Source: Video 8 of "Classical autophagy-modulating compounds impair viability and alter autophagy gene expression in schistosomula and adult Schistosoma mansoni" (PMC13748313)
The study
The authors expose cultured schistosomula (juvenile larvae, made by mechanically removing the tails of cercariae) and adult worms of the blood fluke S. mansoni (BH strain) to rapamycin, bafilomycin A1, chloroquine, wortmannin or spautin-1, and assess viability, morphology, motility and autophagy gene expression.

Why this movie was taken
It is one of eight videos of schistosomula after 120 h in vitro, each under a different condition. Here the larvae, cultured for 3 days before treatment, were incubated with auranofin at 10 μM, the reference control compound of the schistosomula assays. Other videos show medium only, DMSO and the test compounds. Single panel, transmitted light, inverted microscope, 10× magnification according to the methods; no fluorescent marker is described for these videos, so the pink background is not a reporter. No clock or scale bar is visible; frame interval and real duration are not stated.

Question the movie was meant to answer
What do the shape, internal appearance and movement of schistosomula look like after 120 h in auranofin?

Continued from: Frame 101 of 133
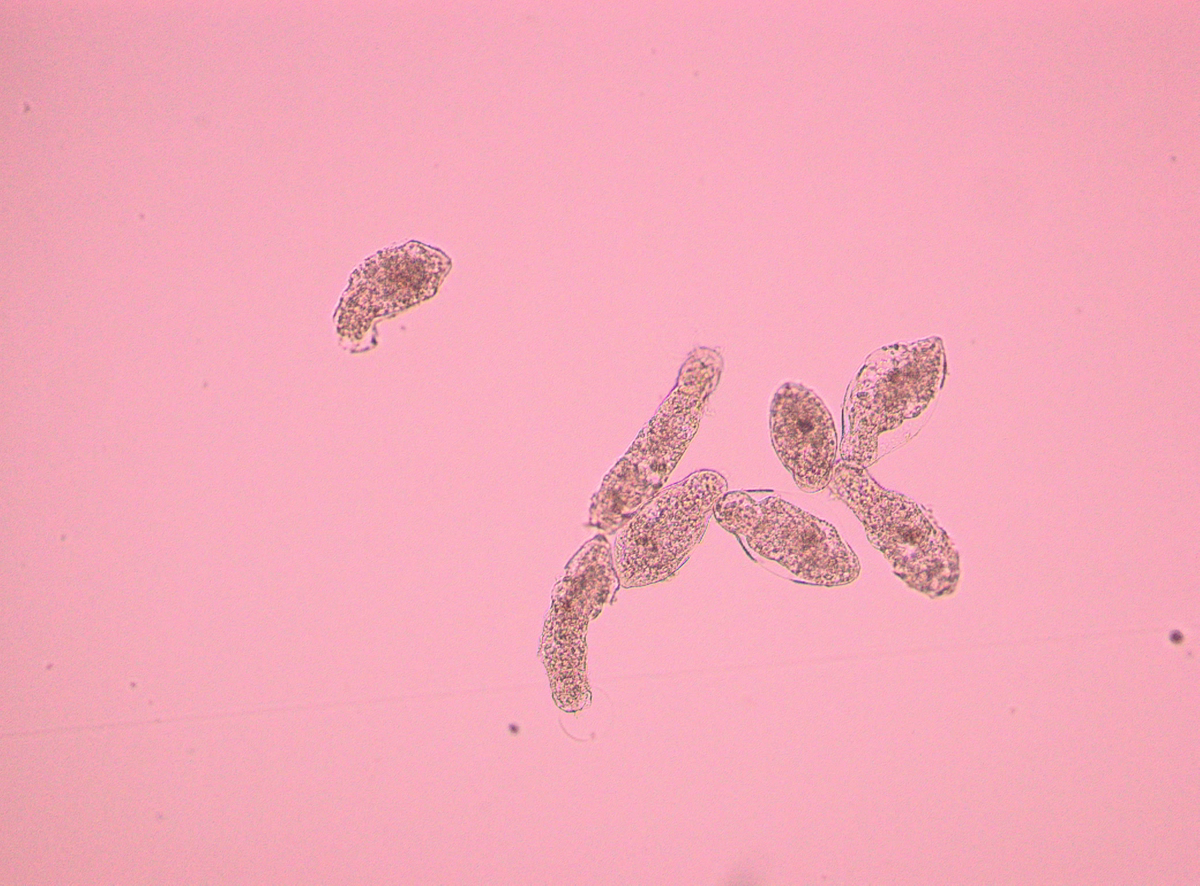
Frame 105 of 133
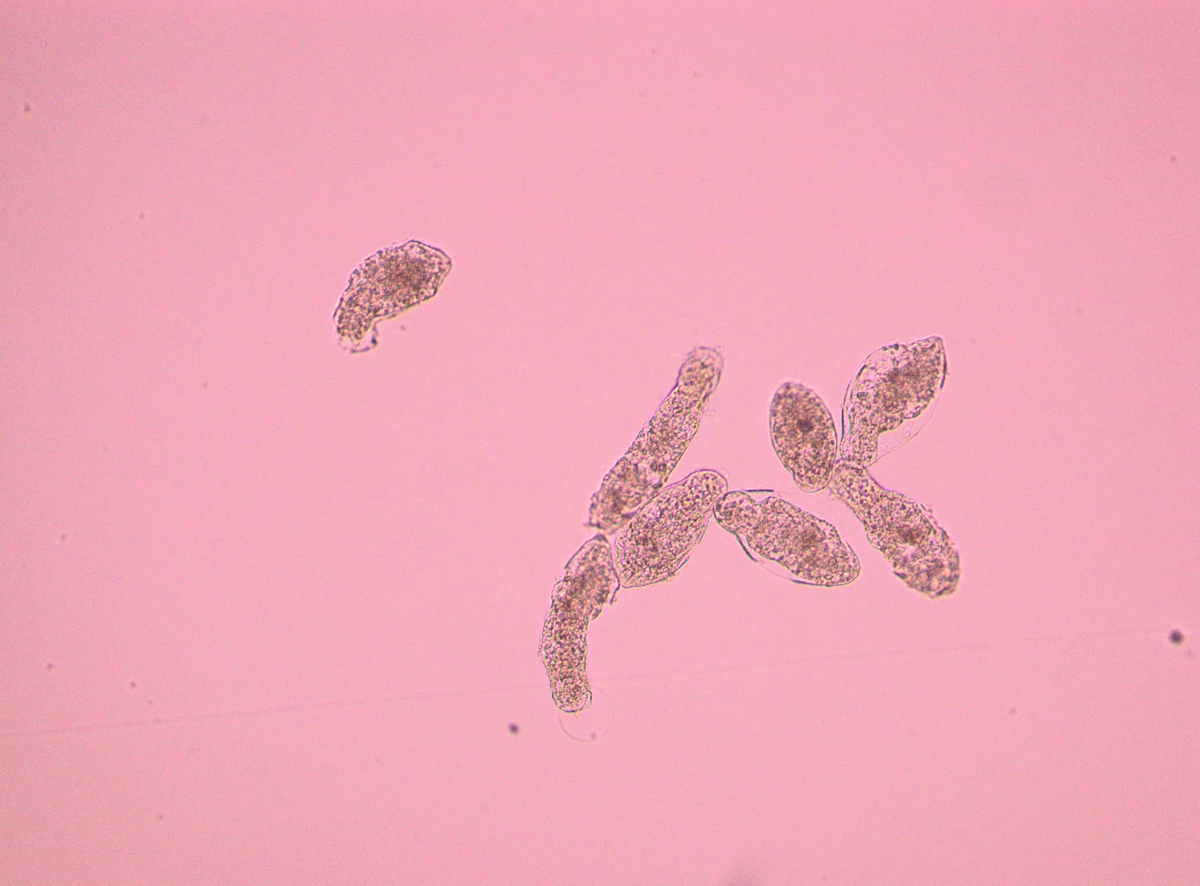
The schistosomula show no muscle activity over these four frames: all eight keep their length, bends and contacts, and the stillness now covers nearly 80% of the recording.

The oval larva lying against the long one is a useful comparison. Its outline is mostly smooth and close-fitting, with only short, thin slivers standing slightly off one flank, yet its interior is coarsely granular and it is as still as its more blistered neighbours. Wide tegument separation is therefore not needed for motility to be lost. Probably damage within the muscle, nerve or energy supply is enough, as would be expected if oxidative injury is body-wide, although the slivers show that its surface is not intact and finer damage would not be resolved here.

The loop at the curved larva's tip looks rounder again without its visible arc moving, which fits recovered image detail rather than new blebbing.

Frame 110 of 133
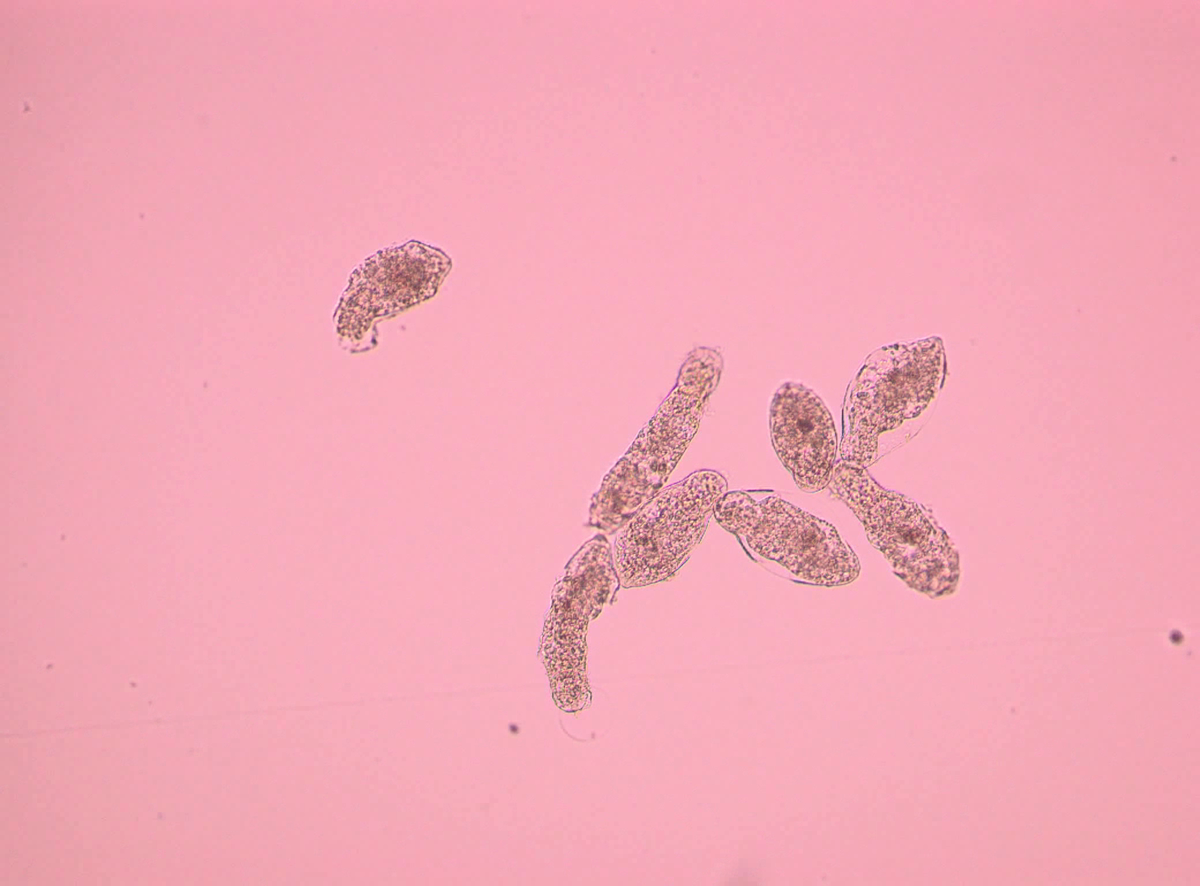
The schistosomula show no muscle activity over these five frames: all eight keep their length, bends and contacts, and the solitary larva's granules, dark mass and clear end pocket stay in the same arrangement. The stillness now covers about 83% of the recording, so lost motility remains the best reading, with paralysis and death unseparated here. The loop at the curved larva's tip and the creased film beside the larva with the broadest envelope fade again, but the faint line in the empty medium fades too, so compression explains this rather than membrane loss.

All eight larvae share the same outcome, with no moving survivor among them. That fits a dose well above the lethal range: in other work the concentration killing half of mechanically transformed schistosomula in 24 h was about 0.8 μM, and 10 μM killed all of them [PMC2910722]. This is still one field that the operator may have chosen, so the proportion affected needs counts across the whole well.

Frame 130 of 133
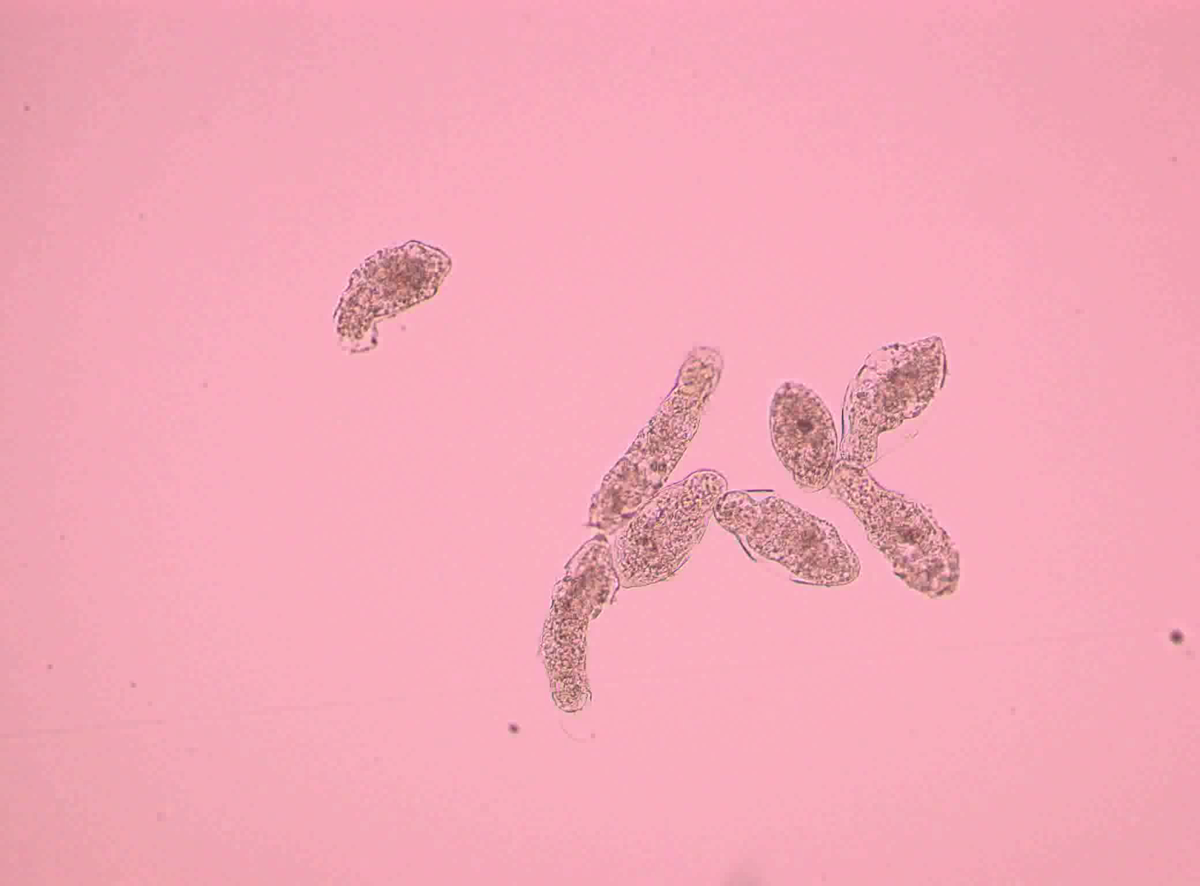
The schistosomula show no muscle activity over these twenty frames. All eight keep their length, bends and contacts, and the solitary larva's granules, dark mass and clear end pocket do not shift. The lower line of the lifted sheet on the middle larva fades while its sharp-edged ends stay put, so compression rather than membrane loss explains it.

With the recording almost over, its answer is consistent: after 120 h in auranofin these larvae are motionless and coarsely granular, and several have surface layers lifted from the tissue. Lost motility is well supported for the recorded period, and with this much damage death is very probable, though the movie itself does not prove it.

The order of injury remains open. If these larvae died within the first day, as schistosomula did at this dose in other work, much of the granularity and tegument separation could be degeneration over the following days rather than the damage that killed them. One dark, coarsely granular, motionless larva in the medium video points the same way, because it reached a similar look without the drug. Earlier time points would be needed to separate the two.

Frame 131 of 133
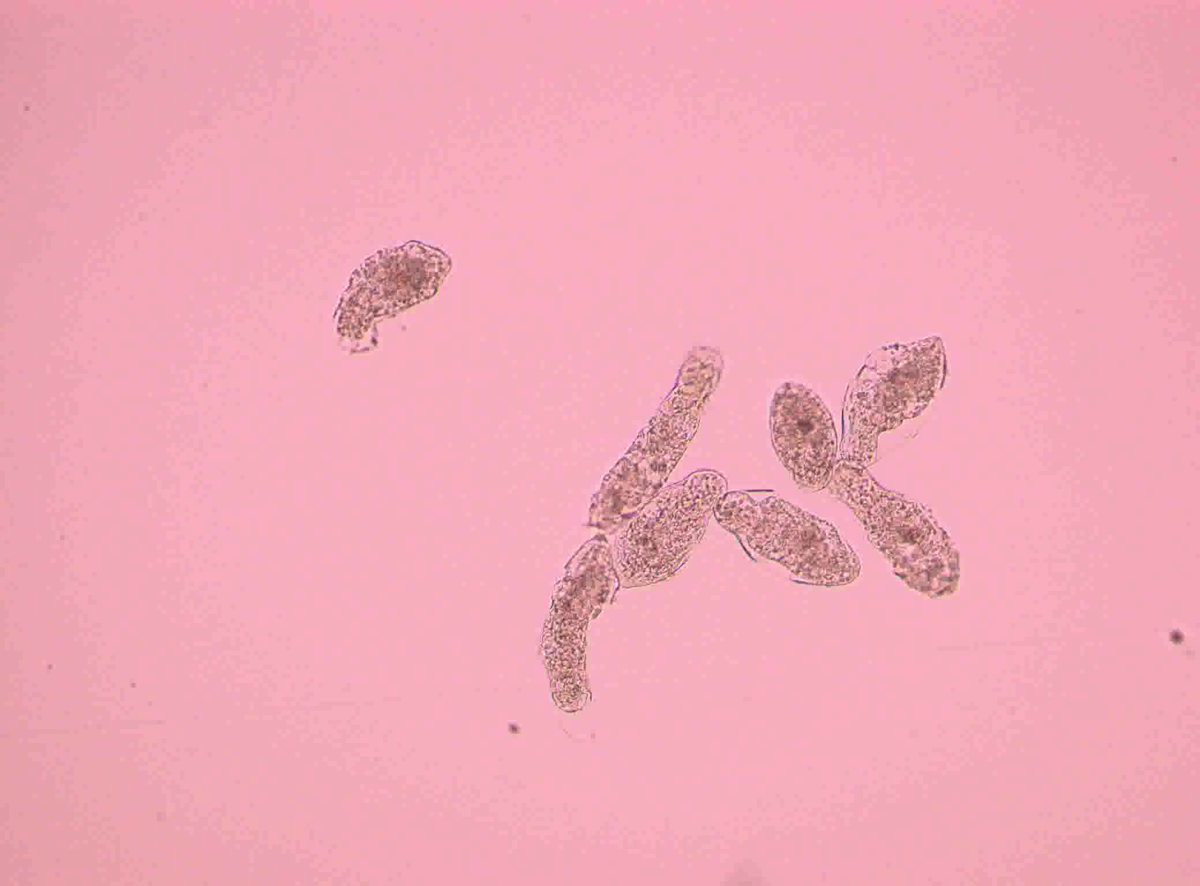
The schistosomula show no muscle activity over this single-frame step: all eight keep their length, bends and contacts, and the compact dark spot inside the smaller oval larva stays fixed among its granules. One more still frame barely changes the case, so lost motility remains the best reading and death is very probable but unproven.

The surface damage does not advance either. The creased film beside the larva with the broadest envelope and the loop at the curved larva's tip remain faint but in the same places. The sharp-edged segments along the middle larva keep their contrast and angle to the body. One of them is strikingly straight and would suit an adhering fibre, but in sharper frames a faint curved line continued from it alongside the body, so the folded edge of a lifted surface sheet is the more likely reading.

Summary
Schistosomula are wrapped in a syncytial tegument that controls exchange with the medium, and the muscles beneath it lengthen, shorten and bend the body. Auranofin is known from other work to inhibit thioredoxin glutathione reductase, the parasite's main redox enzyme, so oxidative damage could impair both layers.

At frame 1, after 120 h of exposure, all eight larvae are already coarsely granular. Several have dark central masses or surface layers standing clear of the tissue. From frame 1 to frame 131, none visibly contracts, bends or changes its contacts with its neighbours, and the granules do not drift. Thin membranes present from the start fade and return in place, for example between frames 61 and 101, as fine detail does in the empty medium; this is compression, not blistering or repair. The movie therefore records the outcome of injury, not its progress. Real duration is unknown because the frame interval is not stated.

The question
After 120 h in 10 μM auranofin, these larvae are motionless, darker and coarsely granular, and fixed in shapes from short ovals to long or bent bodies, often with lifted or ragged surfaces. Frames 1, 23 and 101 show the granules and surface layers best; matching postures in frames 1, 23, 61, 101 and 131 show absence of movement. The controls look different over a similar number of frames: seven of eight larvae in medium and all ten in DMSO change posture, and those larvae are translucent with only about half the fine granular contrast. That supports attribution to auranofin, assuming comparable frame intervals. Death is very probable, because 10 μM auranofin killed all schistosomula within 24 h in other work [PMC2910722], but paralysis would look the same here. Whole-well counts are still needed.

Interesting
1. One larva in the medium video is also dark, coarsely granular and completely still. This appearance is therefore probably a general sign of a dead or dying schistosomulum, and much of the damage under auranofin could be degeneration after early death. Confidence is moderate. Time-lapse over the first day with a membrane-impermeant dye and an ATP assay could establish the order.

2. The middle larva and the one with the broadest envelope have sheets with clear space beneath, while the oval larva beside the long one has only short lifted slivers yet is as still. Sheets could be tegument lifted by fluid, or left behind as tissue shrank, and wide separation does not seem necessary for lost motility. Separation is fairly likely, but its cause is unknown and some edges could be adhering fibres. Electron microscopy and surface-membrane labelling would help.

3. Seven of eight larvae lie in two close groups, a chain of four and a set of three. A damaged surface may have become sticky, but larvae may simply have settled or been swirled together. Confidence is low. Clustering could be compared across treatments after standardized resuspension, including larvae killed by other means.

